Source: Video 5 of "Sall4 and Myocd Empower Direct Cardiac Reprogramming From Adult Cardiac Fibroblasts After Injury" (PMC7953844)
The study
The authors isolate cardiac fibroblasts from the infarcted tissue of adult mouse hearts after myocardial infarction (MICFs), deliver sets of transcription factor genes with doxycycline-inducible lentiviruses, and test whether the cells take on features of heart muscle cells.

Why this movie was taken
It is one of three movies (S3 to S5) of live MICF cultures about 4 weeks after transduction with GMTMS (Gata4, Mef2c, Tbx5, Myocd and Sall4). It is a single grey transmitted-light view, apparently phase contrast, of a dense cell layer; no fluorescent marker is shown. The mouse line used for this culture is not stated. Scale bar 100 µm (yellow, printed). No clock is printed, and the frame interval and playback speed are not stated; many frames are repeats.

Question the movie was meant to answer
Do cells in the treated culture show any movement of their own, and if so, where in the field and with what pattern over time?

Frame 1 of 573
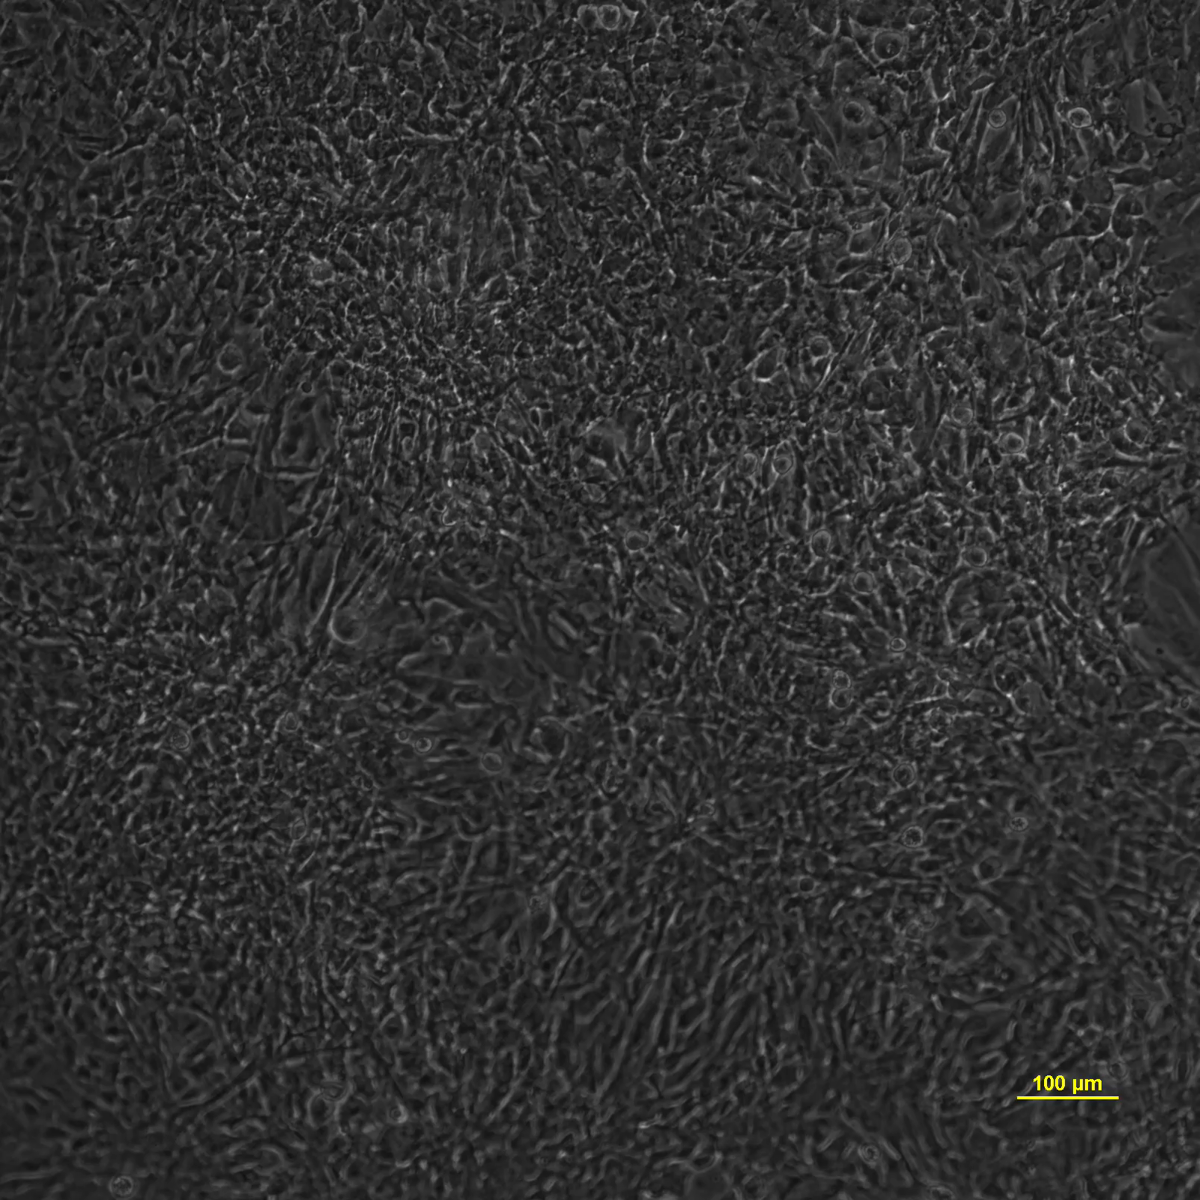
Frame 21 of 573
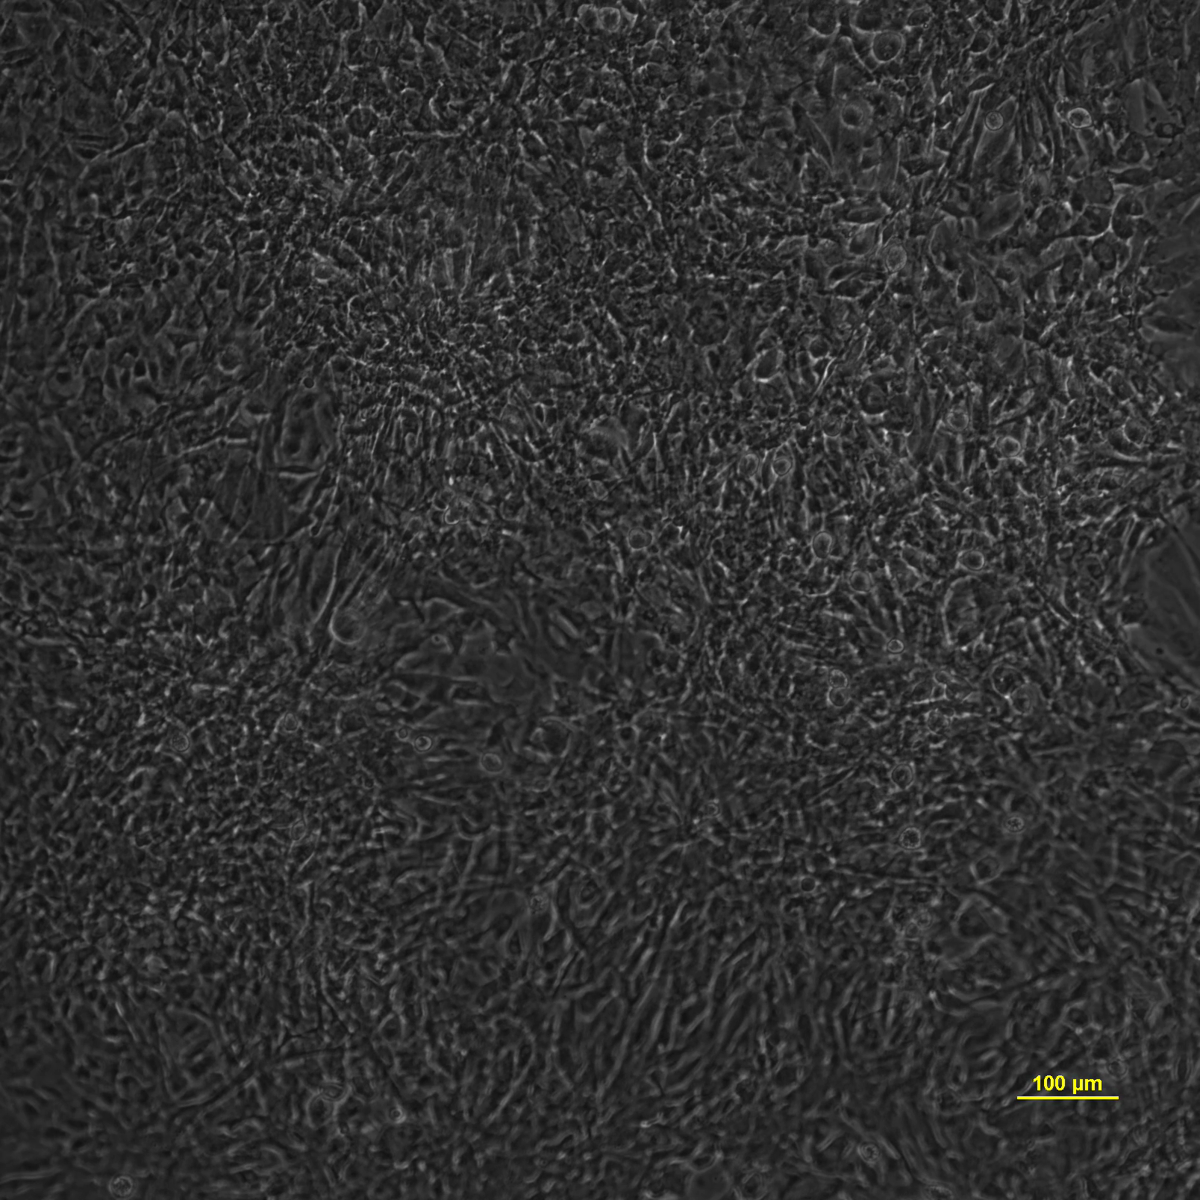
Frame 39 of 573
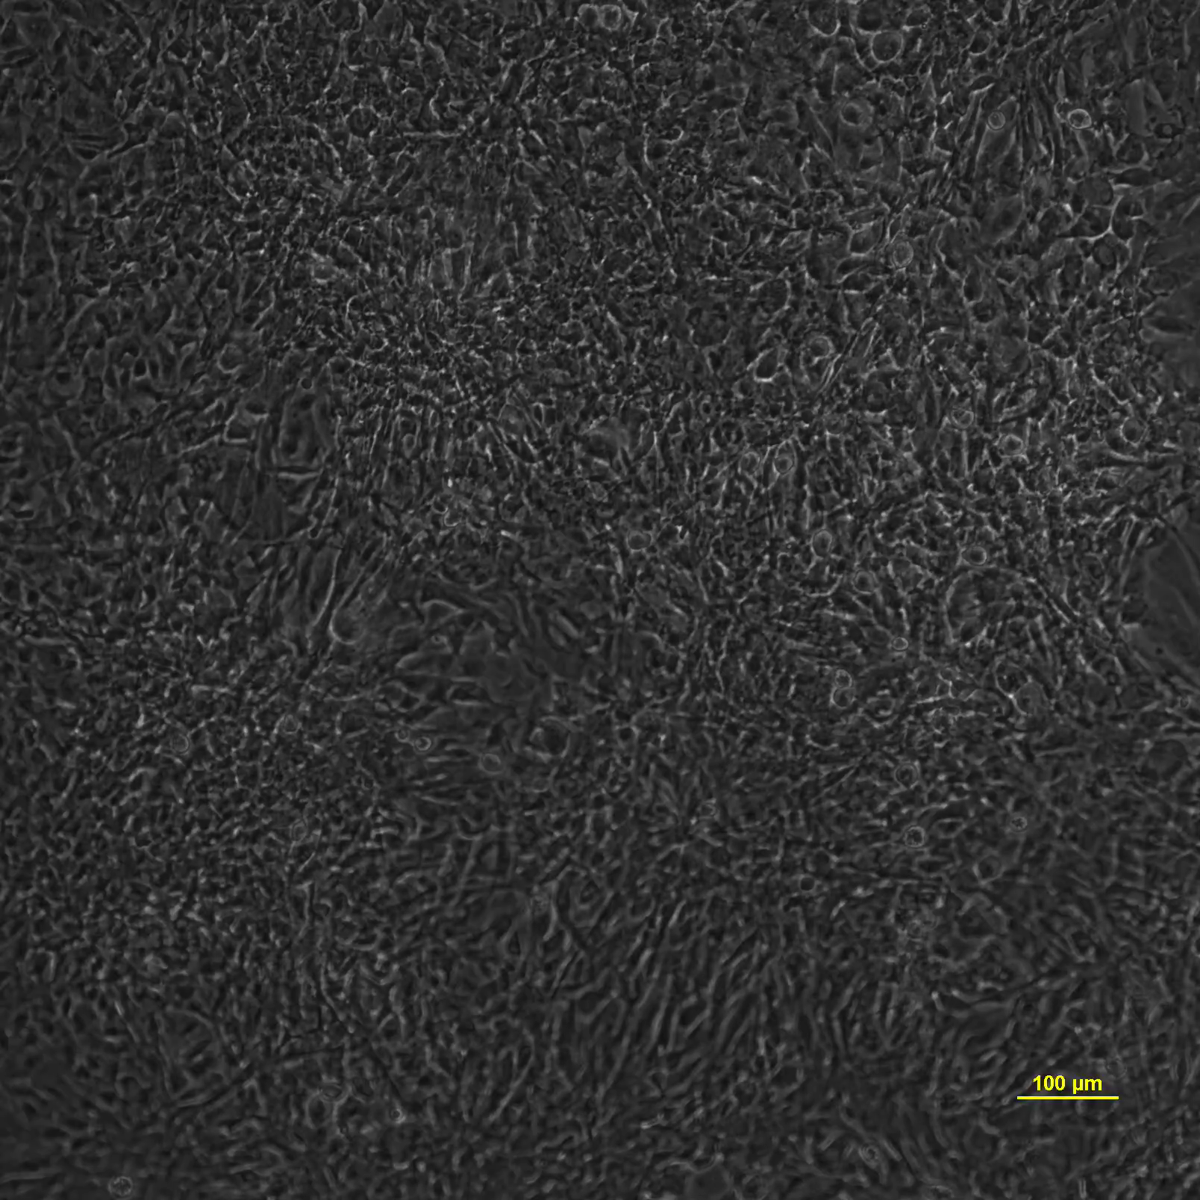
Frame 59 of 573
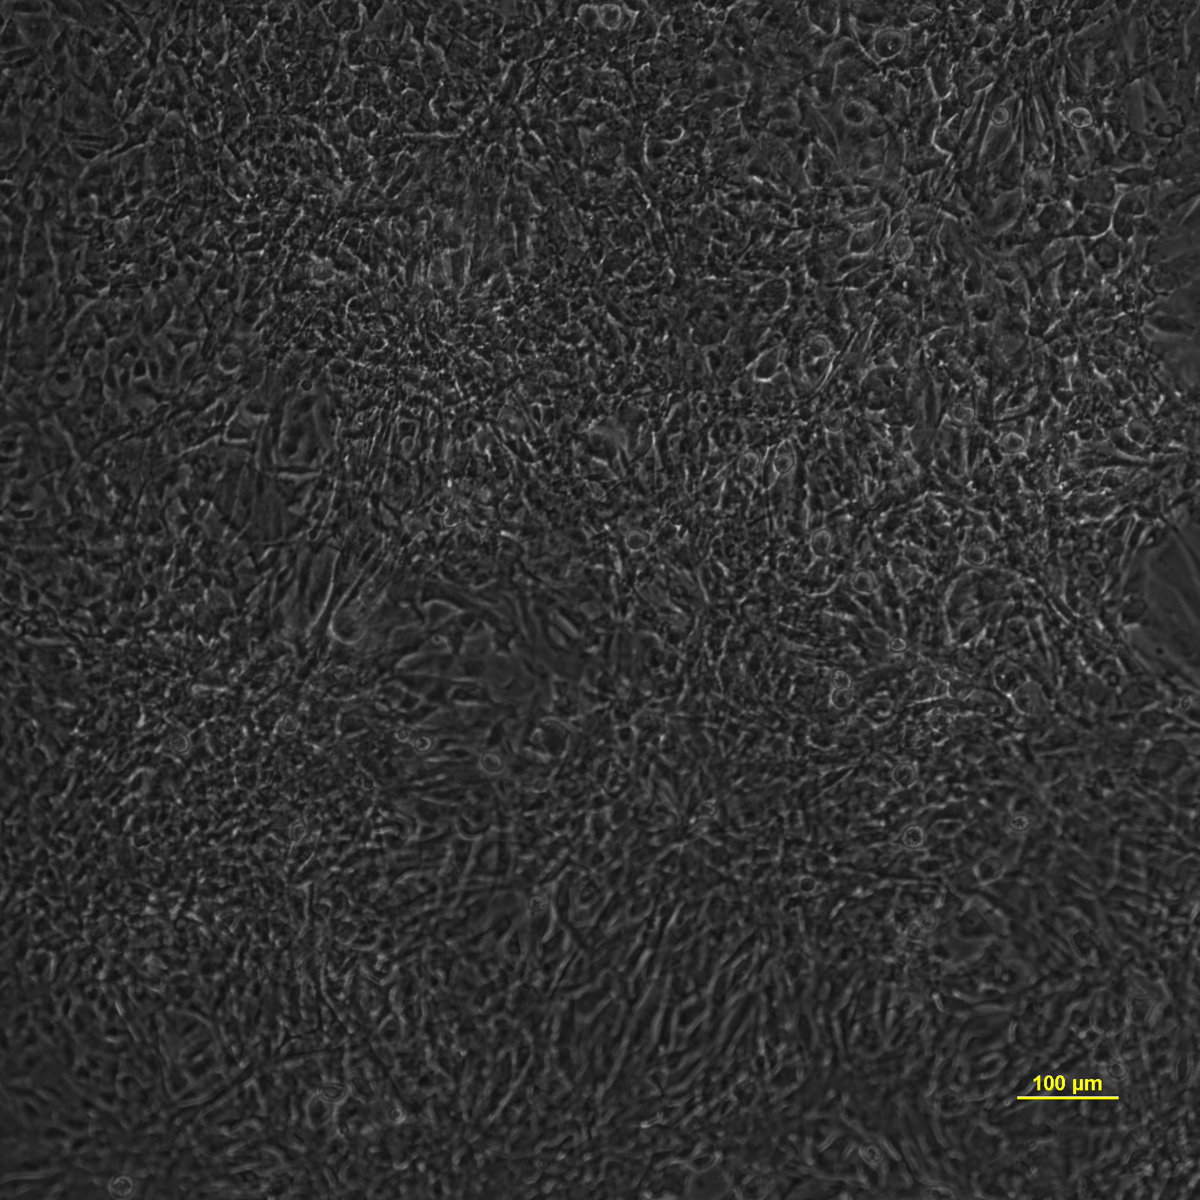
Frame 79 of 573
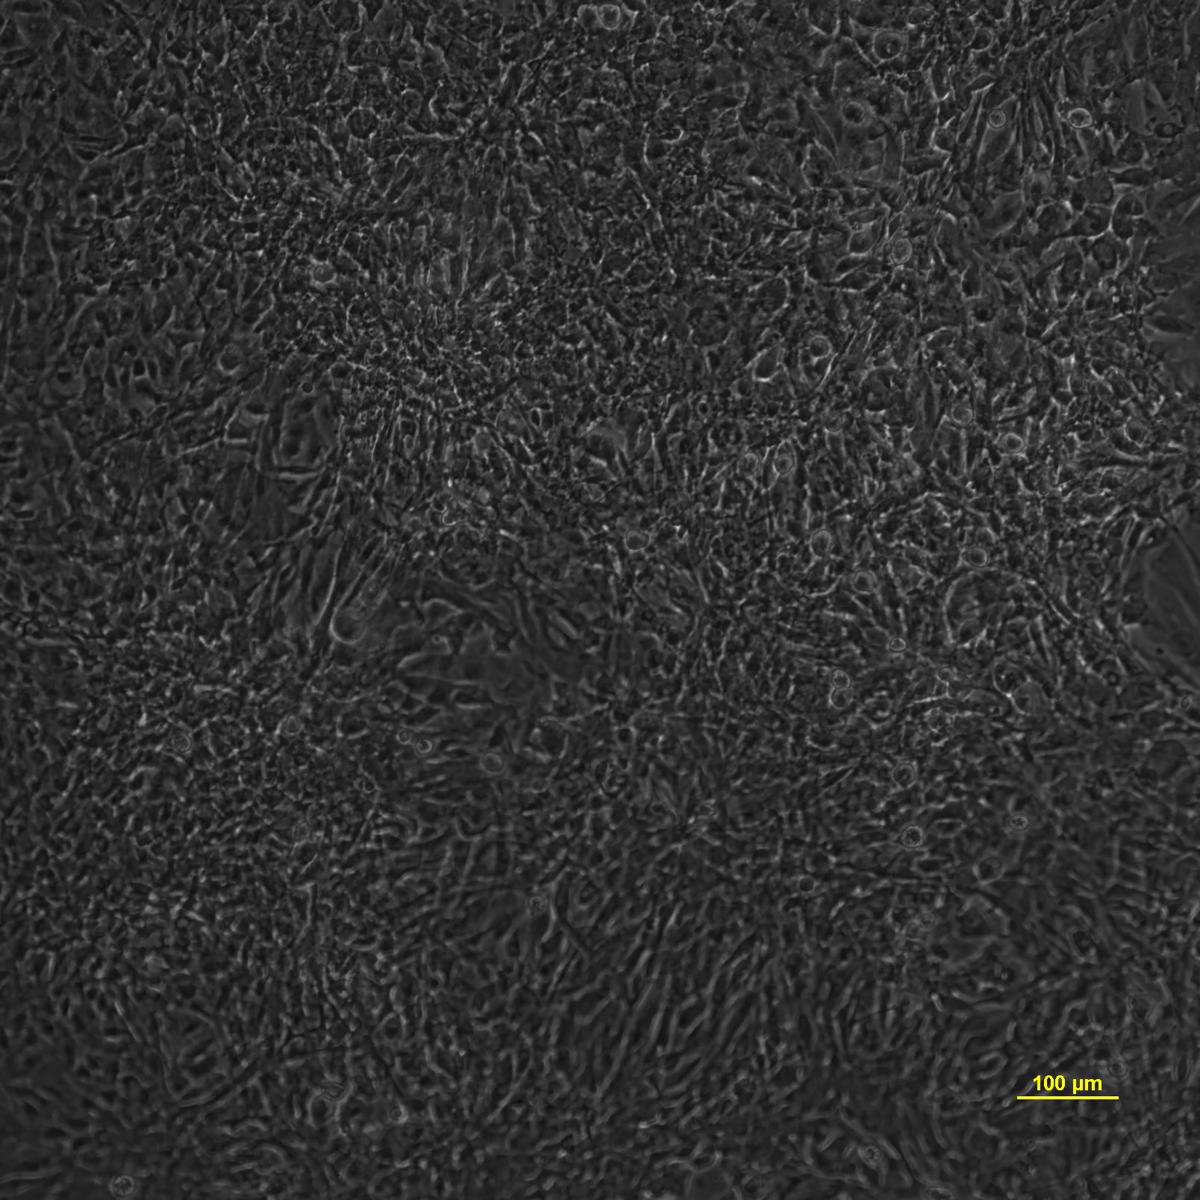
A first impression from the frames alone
Infarct-derived fibroblast culture contracts as one connected tissue, not as scattered beating cells. Seen: eight pulls of the broad cells, each later one preceded by contraction in the dense-patch half, with tissue shifts of about 3-7 µm that reverse. Direct reprogramming commonly yields isolated or patchy beating cells, so ordered activity across a field of mixed cell shapes is notable. Inference: enough converted cells are connected to relay a trigger, and unconverted neighbours may be pulled or conduct passively. No untreated culture is shown, so GMTMS is not proven to be the cause.

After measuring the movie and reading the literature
Reprogrammed fibroblast sheet contracts in slow, ordered sequence
In this one recording of fibroblasts from injured mouse hearts given five heart-muscle genes, a contraction crosses about 1.2 mm of joined cells in the same rough order on all eight beats, but other recordings of the same spot do not keep that order, and what links the cells was not tested.

What did not hold comes first. The order of contraction seen in S5 is not a stable property of this culture: S4, the same spot, has a different order, and single beats in S3 disagree with one another in 9 of 21 pairs. Nothing here tests how cells are linked, or compares treated with untreated cells.

What does hold: the sheet contracts rhythmically almost everywhere. Tracking 576 overlapping windows against rest, where noise is about 0.1 px, 90% of the field moves over 1 µm and 36% over 3 µm, then settles back. Nearly all moving windows share one period of 77 file frames. Drift and focus do not explain this.

In S5 the lower left leads, then the upper left and centre, then the right, on all eight beats; timing maps agree in 28 of 28 beat pairs (0.62-0.93). A zone of area shrinkage moves across the field with stretched tissue beside it, so this is more than one patch tugging a passive sheet. Still, only 37% of windows shrink clearly, and the rest may be passengers. The sequence takes 37% of a cycle by displacement or 58% by local contraction, which makes it slow, but the frame rate is unknown.

S3 proved to be this same site at twice the magnification, rotated 26.5 degrees; S4 is its red view. The three movies are therefore one site, not three repeats. They also supply a marker map, most likely Myh6-mCherry. Red cells are scattered through the site, yet 88% of 145 marker-poor windows also move, and red intensity does not predict motion size (rho 0.05).

So 'one connected tissue' is supported mechanically at one site. 'Relays a trigger' is inference, and phase-locked pacemakers fit nearly as well. That GMTMS is the cause rests on the paper's own controls and factor removal, not on this movie.

The paper reports only abundant strongly beating cells. Figures 2, 3 and 7 show no contraction data; supplement pages were read only as labels, and Figures 1, 4-6 were not viewed. The nearest paper I opened, PMC4579788, already shows beating reprogrammed fibroblasts with connexin 43 between neighbours. What is left as new is the measured order and slowness of contraction across one field of adult infarct-derived cells: a new case of a known kind.

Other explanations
1. Several pacemakers phase-locked, not a relayed wave (about 35%; overlaps the best explanation). For: different order in S4, inconsistent beats in S3, irregular left-side intervals. Against: near-planar lag and 28 of 28 positive beat pairs in S5.
2. One contracting patch drags the rest (about 15%). For: smooth displacement, stretch beside the front, motion in marker-poor windows, 63% of windows with little shrinkage. Against: shrinkage peaks at separate places at separate times (lag spread 37-58% of a cycle by the two measures), whereas elastic pull should be nearly immediate. Viscous creep was not modelled.
3. Sampling or playback artefact giving a false direction or speed (about 8%). Against: S5 and S3, sampled every 6.5 and 9.25 file frames, give similar periods (76.7, 73.9). For: S4, sampled like S3, gives 67.9; frames are dropped; the true rate is unknown.
4. Drift, focus, compression or flow (under 2%). Against: near-zero mean shift, return to rest, same motion-size map in S3 (rho 0.84).
5. Carried-over heart muscle cells (about 5-10%). Against: control bars show essentially no mCherry+ cells and the control image no troponin+ cells; leaving out Sall4 abolished beating. For: the text describes no fibroblast sorting of infarct cells, about 98% vimentin-positive, and no lineage-traced beating movie.

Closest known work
Nearest paper opened, apart from the source: PMC4579788 (passages). Same: direct-reprogrammed fibroblasts, many spontaneously beating cells, connexin 43 between neighbouring cells. Differs: mainly embryonic fibroblasts, GHMT with microRNAs and TGF-beta inhibition, no contraction-order map in the passages read; it quotes under 0.1% beating conversion for adult fibroblasts in earlier work.
PMC7953844 (opened): the source; reports beating, not its order or reach.
PMC3123623 (abstract only): fibroblasts joining two heart-muscle networks allow synchrony but slow propagation; true cardiomyocytes on a chip.
PMC7511828 (abstract only): motion-vector maps of iPSC-cardiomyocyte sheets; different cells.
PMC6800441, PMC6482135 (abstracts only): higher contractile yield by factor ratio; no wave in the abstract.
Left as new: a measured field-wide contraction order, with its slowness, in one site of adult infarct-derived reprogrammed cells. No such map turned up in searches 31, 32, 39, 40, which cover only openly licensed titles and abstracts.

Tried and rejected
Matching S3 to S5 without rotation failed; a rotation search gave a clear match. Two bulk scripts printed nothing and were redone in pieces. A fixed left-to-right order as a property of the culture was rejected: S4 does not share it, and S3 beats disagree. Red marker as predictor of motion size was rejected (rho 0.05). Left-right interval covariance was not usable because times are quantised by 6.5-13 file frames. Not run, and no calls remain: tracking of S1, S2, S6; viewing of supplement pages and Figures 1, 4-6.

